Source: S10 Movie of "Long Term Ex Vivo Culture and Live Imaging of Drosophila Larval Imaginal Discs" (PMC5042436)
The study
The authors dissect imaginal discs from Drosophila larvae, keep them in an insulin-rich culture medium under low-gelling agarose, and film cell behaviour by confocal microscopy. One focus is the retinal basal glia, which enter the developing eye disc from the optic stalk. They comprise three major types: carpet, surface and wrapping glia.

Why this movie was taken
It looks at the carpet glia, two giant cells with large nuclei. A mid-third-instar C135>Moesin-GFP eye-antennal disc, with no further treatment, was cultured at 25°C. C135-Gal4 is used as a carpet-glia-specific driver; Moesin-GFP (green), an actin-binding reporter, is used here to follow the cell membrane. Repo (magenta) is a pan-glia marker and labels glial nuclei; overlap with green looks white. Single panel, 91 frames over 7.5 h, so about 5 min apart (calculated, not stated). The printed clock is hr:min:sec. Scale bar 30 µm. The disc's orientation is not stated for this movie.

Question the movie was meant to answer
How does the carpet glia membrane behave over time in a cultured eye disc, and does this differ between regions of the cell?

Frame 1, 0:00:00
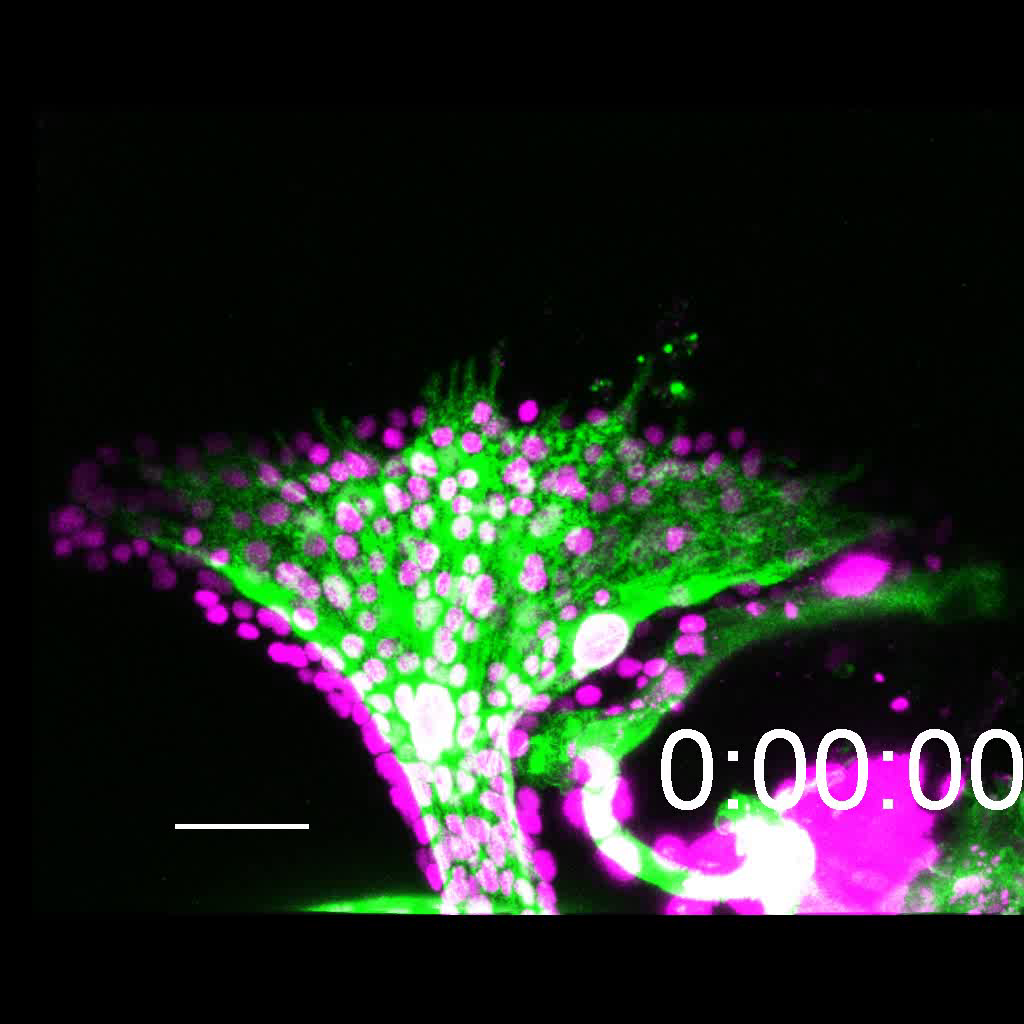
Two carpet glia are spread as a thin sheet across the base of the eye disc, fanning out from the optic stalk. In other work, these giant, polyploid subperineurial-type glia divide the glial field into two layers: photoreceptor axons and wrapping glia lie on the apical face, while surface glia are found on both faces and only the apical ones become wrapping glia [PMC7595039]. Ablating carpet cells lets glia move ahead of neuronal differentiation, so they help restrain migration [PMC6449730].

Here the carpet cells have already left the stalk. Two Repo-positive nuclei, roughly 15 µm long against about 5 µm for their neighbours, sit near the stalk mouth and along one flank, well behind the front. Many small glial nuclei crowd the stalk and fan; their overlap with Moesin-GFP may reflect stacked layers rather than driver expression.

The membrane already differs by region. The front, away from the stalk, bears fine, finger-like protrusions, probably actin-rich filopodia, whereas the flanks form smooth, intense borders, perhaps thickened or actin-rich edges. Some small nuclei lie at or just beyond the detectable front, which fits other work placing the carpet edge slightly behind the leading glia [PMC7595039]. The movie will test whether the front is more dynamic than the flanks, and whether it advances.

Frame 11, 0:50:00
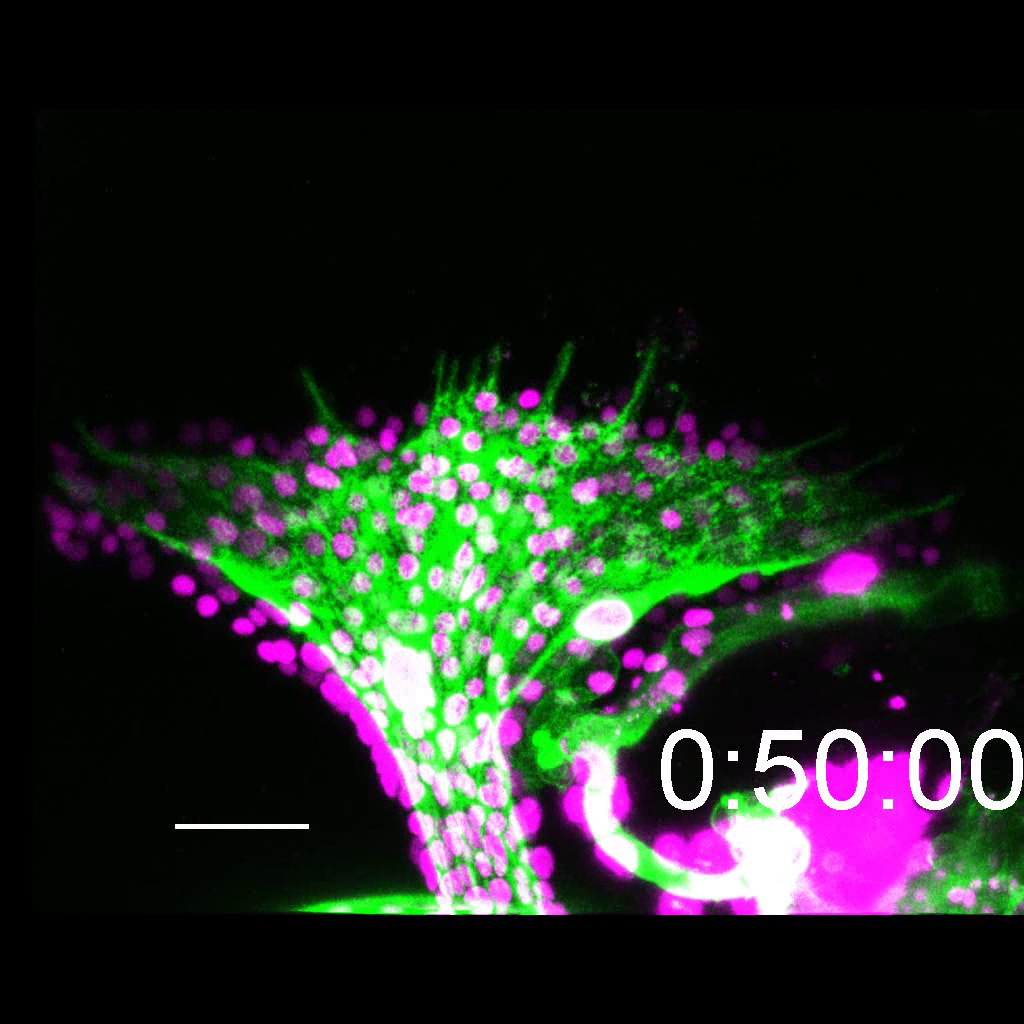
The carpet glia are extending their front mainly by probing, while the sheet behind creeps forward. Within 10 minutes a protrusion emerges on one side of the central cluster, another joins on the other side by about 25 minutes, and more fan out at the lateral corners. The longest reach roughly 15–20 µm. Several persist for 25 minutes or more, longer than many typical filopodia, so they may be stabilised by adhesion to the disc's basal matrix, with bundled actin beneath Moesin-GFP. The leading central glial nuclei move only about 2–3 µm in the same 50 minutes, so advance is real but much smaller than the reach of the probes.

The flanks stay smooth and intense, supporting the regional difference, and their taut outline suggests tension, perhaps from actomyosin. Both giant nuclei move inside this slowly changing outline: the one near the stalk mouth shifts about 10 µm away from the stalk toward its flank, while the other moves less, about 5 µm, and turns its long axis along the edge. Cytoskeletal pulling is plausible, though slight tissue settling could contribute.

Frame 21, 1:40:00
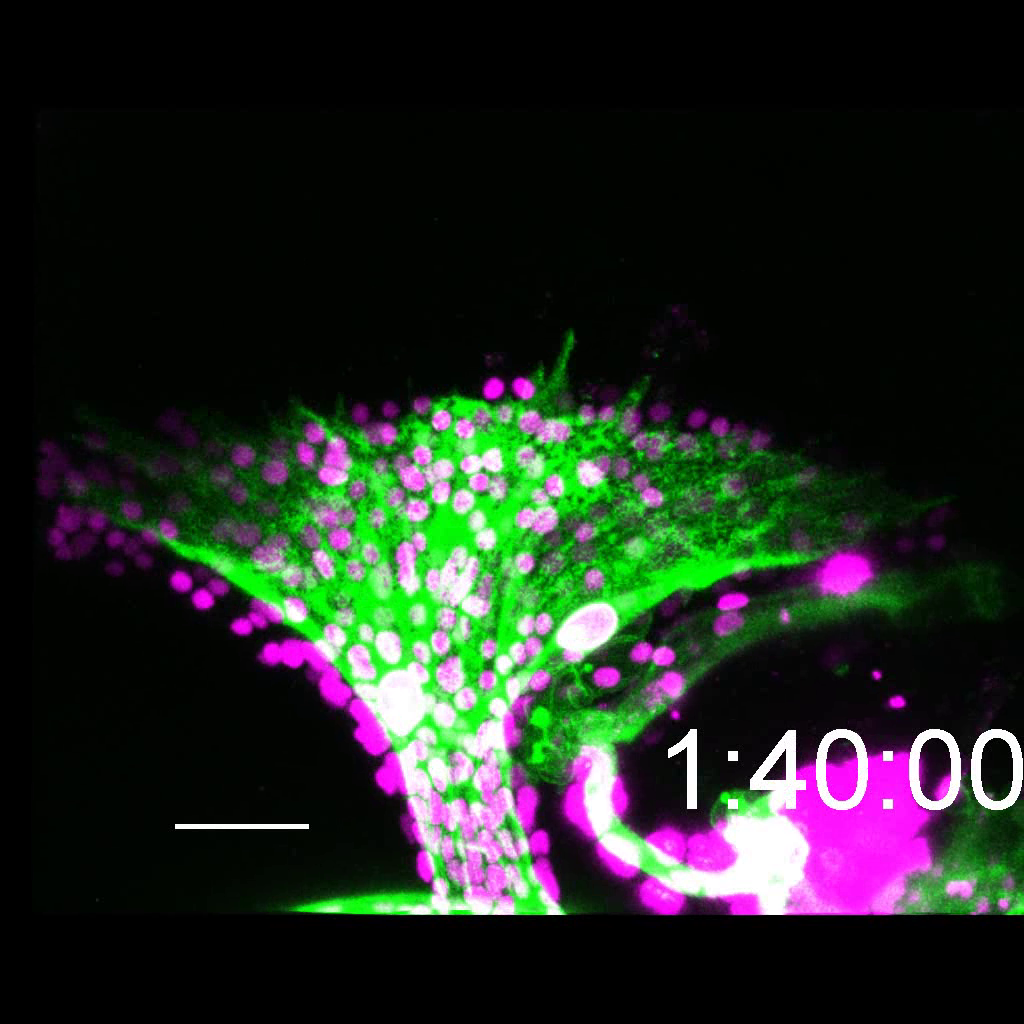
The carpet glia withdraw most of their long front protrusions, so these are temporary probes rather than permanent extensions. The central cluster shortens first and is gone by the end, and the long protrusions on either side dwindle to stubs. One central process shrinks, then regrows to about 10–15 µm in roughly the last 10 minutes. This suggests local actin assembly and disassembly, perhaps with loss of matrix adhesion, not general collapse. The central front edges forward only about 2 µm; two Repo-positive nuclei, probably surface glia, now sit just beyond its detectable membrane.

The flanks remain smooth, strengthening the regional contrast. Both giant nuclei reverse: the one near the stalk drops back about 5 µm, mostly within the first 15 minutes; the flank nucleus first moves outward, then slides about 8 µm stalkward along its edge. Because nearby nuclei hold position, drift is unlikely; microtubule- or actomyosin-based positioning is plausible. Their earlier outward shift was therefore shuttling, not steady travel with the front.

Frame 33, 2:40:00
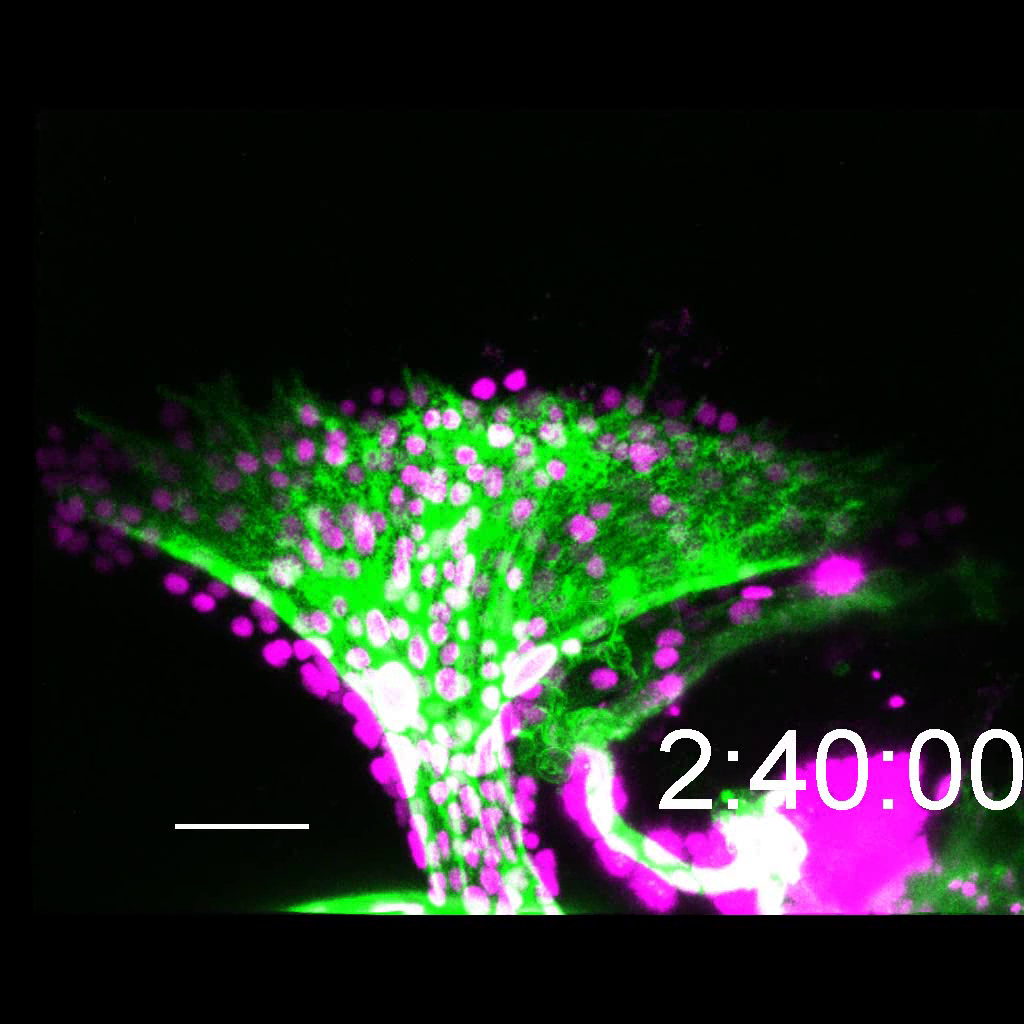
The carpet glia keep remodelling the front by local turnover, while the giant flank nucleus makes its longest move so far. That nucleus barely shifts for the first 10 minutes, then slides about 15 µm stalkward along the edge at a fairly steady 3 µm per 10 minutes, narrowing from an oval to a spindle as it nears the stalk mouth. Nearby flank tissue stays put, so active pulling by microtubule motors or actomyosin is plausible, with squeezing in the narrowing neck. The border it vacates thins but stays smooth. The giant nucleus on the opposite side holds its position, so the two cells move their nuclei independently.

At the front, the long central process lengthens slightly, thins, and is lost by about 2:20; a finer one appears nearer the flank nucleus's side by 2:30. Several short processes have spread along the opposite shoulder, where the membrane edge also extends by roughly 5 µm. The leading central glial nuclei barely advance, so this gain is local, not an advance of the whole sheet.

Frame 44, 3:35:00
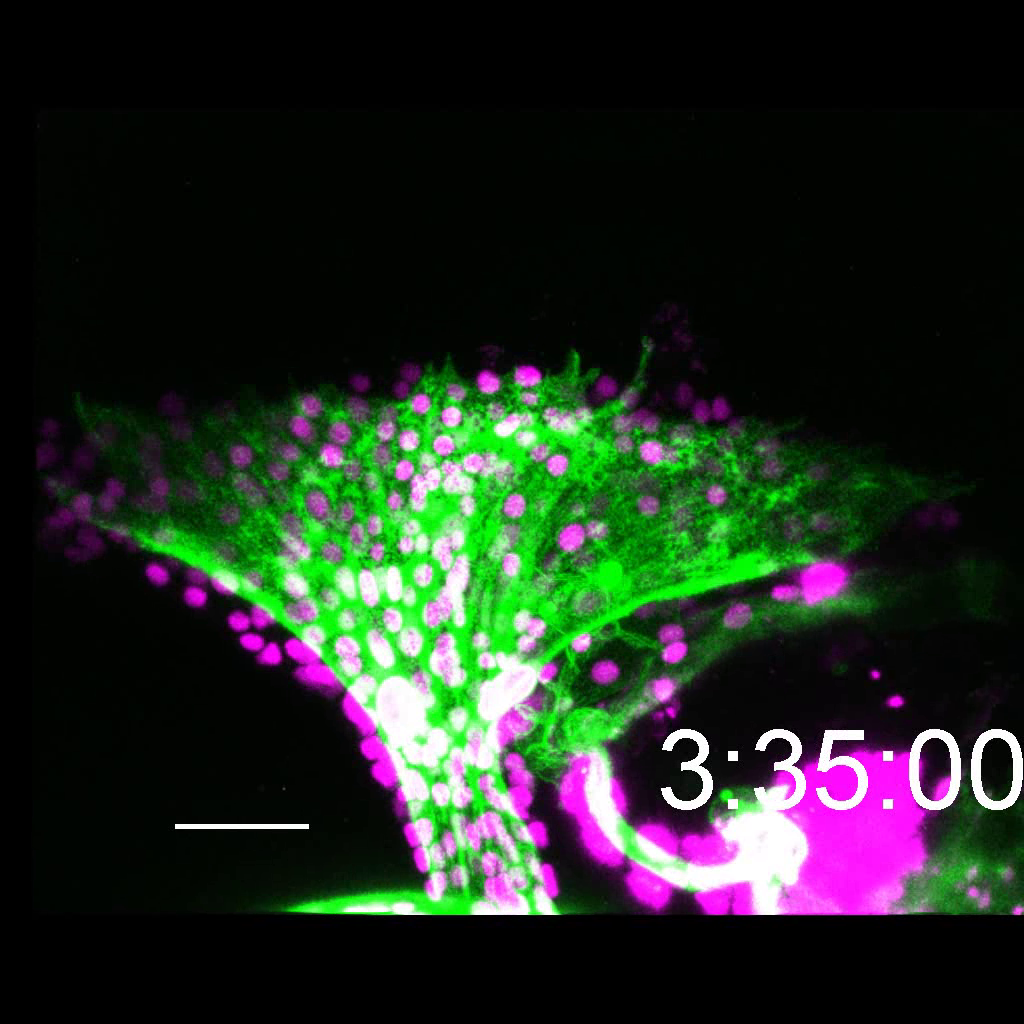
The carpet glia push the central front forward as a continuous edge while individual processes turn over. The central membrane gains roughly 4–6 µm and catches up with the two Repo-positive nuclei that lay beyond it; these nuclei themselves move only 1–2 µm, so here the carpet closes the gap on the small glia. On the shoulder that had been spreading, most short processes are lost and the outermost margin draws back a little, but the gaps beside it and toward its corner fill in, so much of its gain is kept. Beyond the opposite corner a fine process reaches outward by 3:10 and persists. A central process shrinks to a stub by about 3:15, then regrows to about 15 µm near the same place, mostly in the last 10 minutes, perhaps guided by remaining adhesions.

The flank the giant nucleus vacated now carries a narrower, more sharply outlined Moesin-GFP band; actin bundling, or simple closing of the space the nucleus occupied, could explain this. That nucleus slows, moving only about 6 µm stalkward and becoming plumper, possibly as it meets the crowded neck. Outside this flank, tangled processes of uncertain origin straighten into branched strands that appear to contact the border, which itself remains free of front-like spikes.

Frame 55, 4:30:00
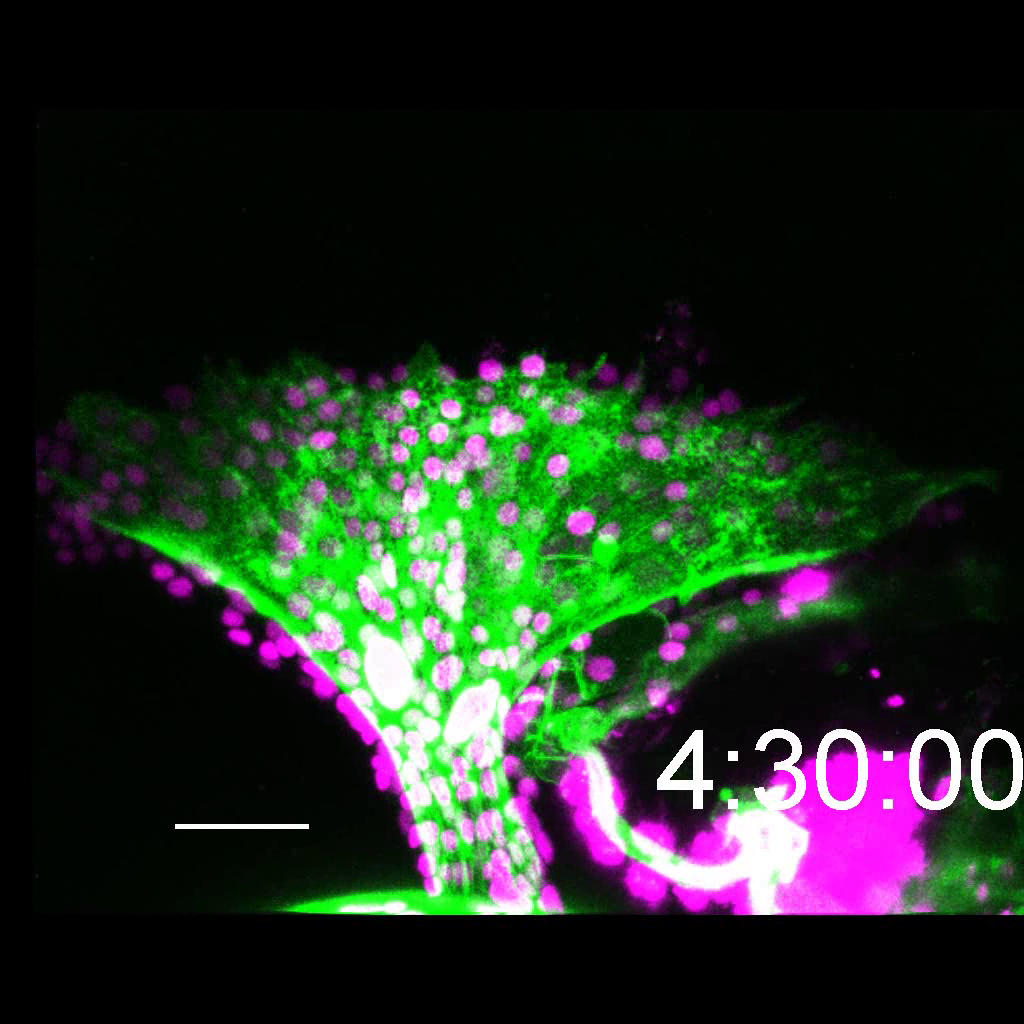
The two carpet glia now move their giant nuclei in opposite directions. The former flank nucleus continues about 9 µm into the stalk mouth, mostly by 4:00, then nearly stalls, so its earlier slowing was not a stop at the crowded neck. The other holds still until about 3:55, then moves some 8 µm away from the stalk. This supports independent positioning in each cell, though one nucleus crowding the neck could also displace its neighbour.

At the front, the carpet glia lose the long central processes: one shrinks from about 4:00, and another beside the centre is gone by 4:20. Meanwhile the shoulder on the side of the outward-moving nucleus spreads about 7 µm as a broader, ragged margin, much more than the 2–3 µm gained by the leading central nuclei, and the opposite corner's tip lengthens by about 5 µm. This may reflect a shift from bundled filopodial actin to branched, lamella-like protrusion. The flank band slims along its outer half but brightens at its very end and stays largely smooth, suggesting that actin is redistributed along the border rather than driving protrusive growth.

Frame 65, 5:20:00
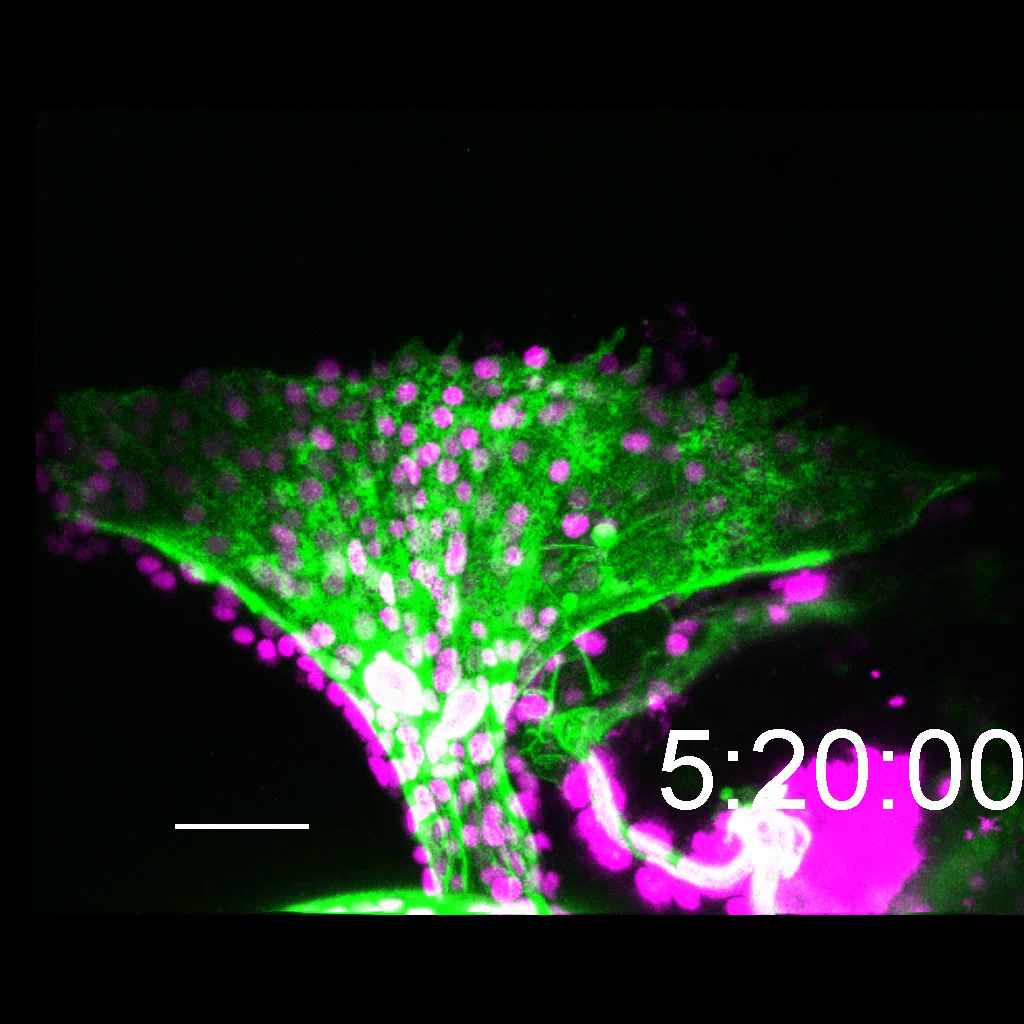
The carpet glia switch protrusive activity from one part of the front to another. On the flank-band side of centre, one short spike lengthens to about 9 µm and a row of others fans out beyond the glial nuclei, most clearly late in the interval; the continuous edge beneath them also moves forward by roughly 4–5 µm. The opposite shoulder, ragged at 4:30, smooths by 5:20 without falling back, and the membrane toward its corner fills in by about 5 µm. Spiky and ragged edges are thus passing forms, but the ground they cover is held. Local adhesion or actin-assembly signals may alternate along the edge. The leading small glial nuclei gain only about 1–2 µm.

The flank band stays free of front-like spikes but thickens again at its outer end, suggesting that its actin bundling or folding fluctuates.

The giant nucleus that had moved outward gives back about 4 µm by roughly 5:05, then holds and becomes rounder. The other shifts only 2–3 µm sideways toward it, keeping a tapered stalkward end. The two now lie side by side at the stalk mouth, which argues against steady separation and fits shuttling within each cell.

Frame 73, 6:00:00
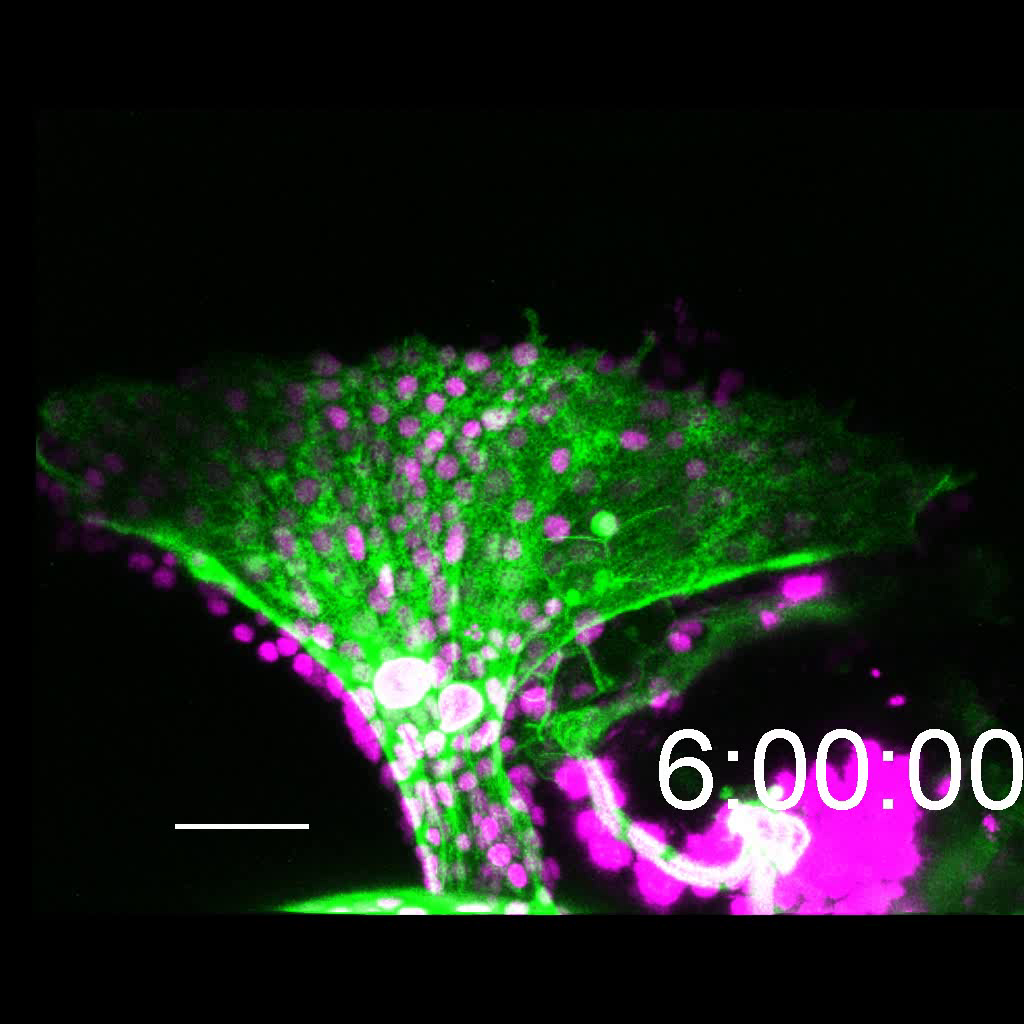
The carpet glia again move protrusive activity along the front while the edge creeps forward. The continuous margin at the centre and adjoining shoulder gains about 2–3 µm. The fan of short spikes on the flank-band side largely retracts, and that corner's fine tip pulls back about 5 µm. A new process emerges ahead of the leading central nucleus by 5:30 and reaches about 9 µm; it thins and shortens around 5:45–5:50, then regrows by 6:00. The opposite corner spreads several micrometres to the limit of the imaged field, exposing a curved edge late on. Competition for actin or local adhesion signals could produce this alternation.

The flank opposite the flank band develops a thicker bulge in its border, although overall signal is falling, so this border is being remodelled; it still grows no front-like spikes. The flank band looks slimmer and dimmer, but the general dimming could explain that.

The giant nuclei stay paired at the stalk mouth, moving only 1–3 µm. Both look rounder, which may mean that pulling or squeezing has eased, although small overlapping nuclei contributed to the earlier tapered outline.

Within the fan, one small glial nucleus edges outward until 5:45, then drops back about 7 µm within 10 minutes, so glia near the carpet also move back and forth.

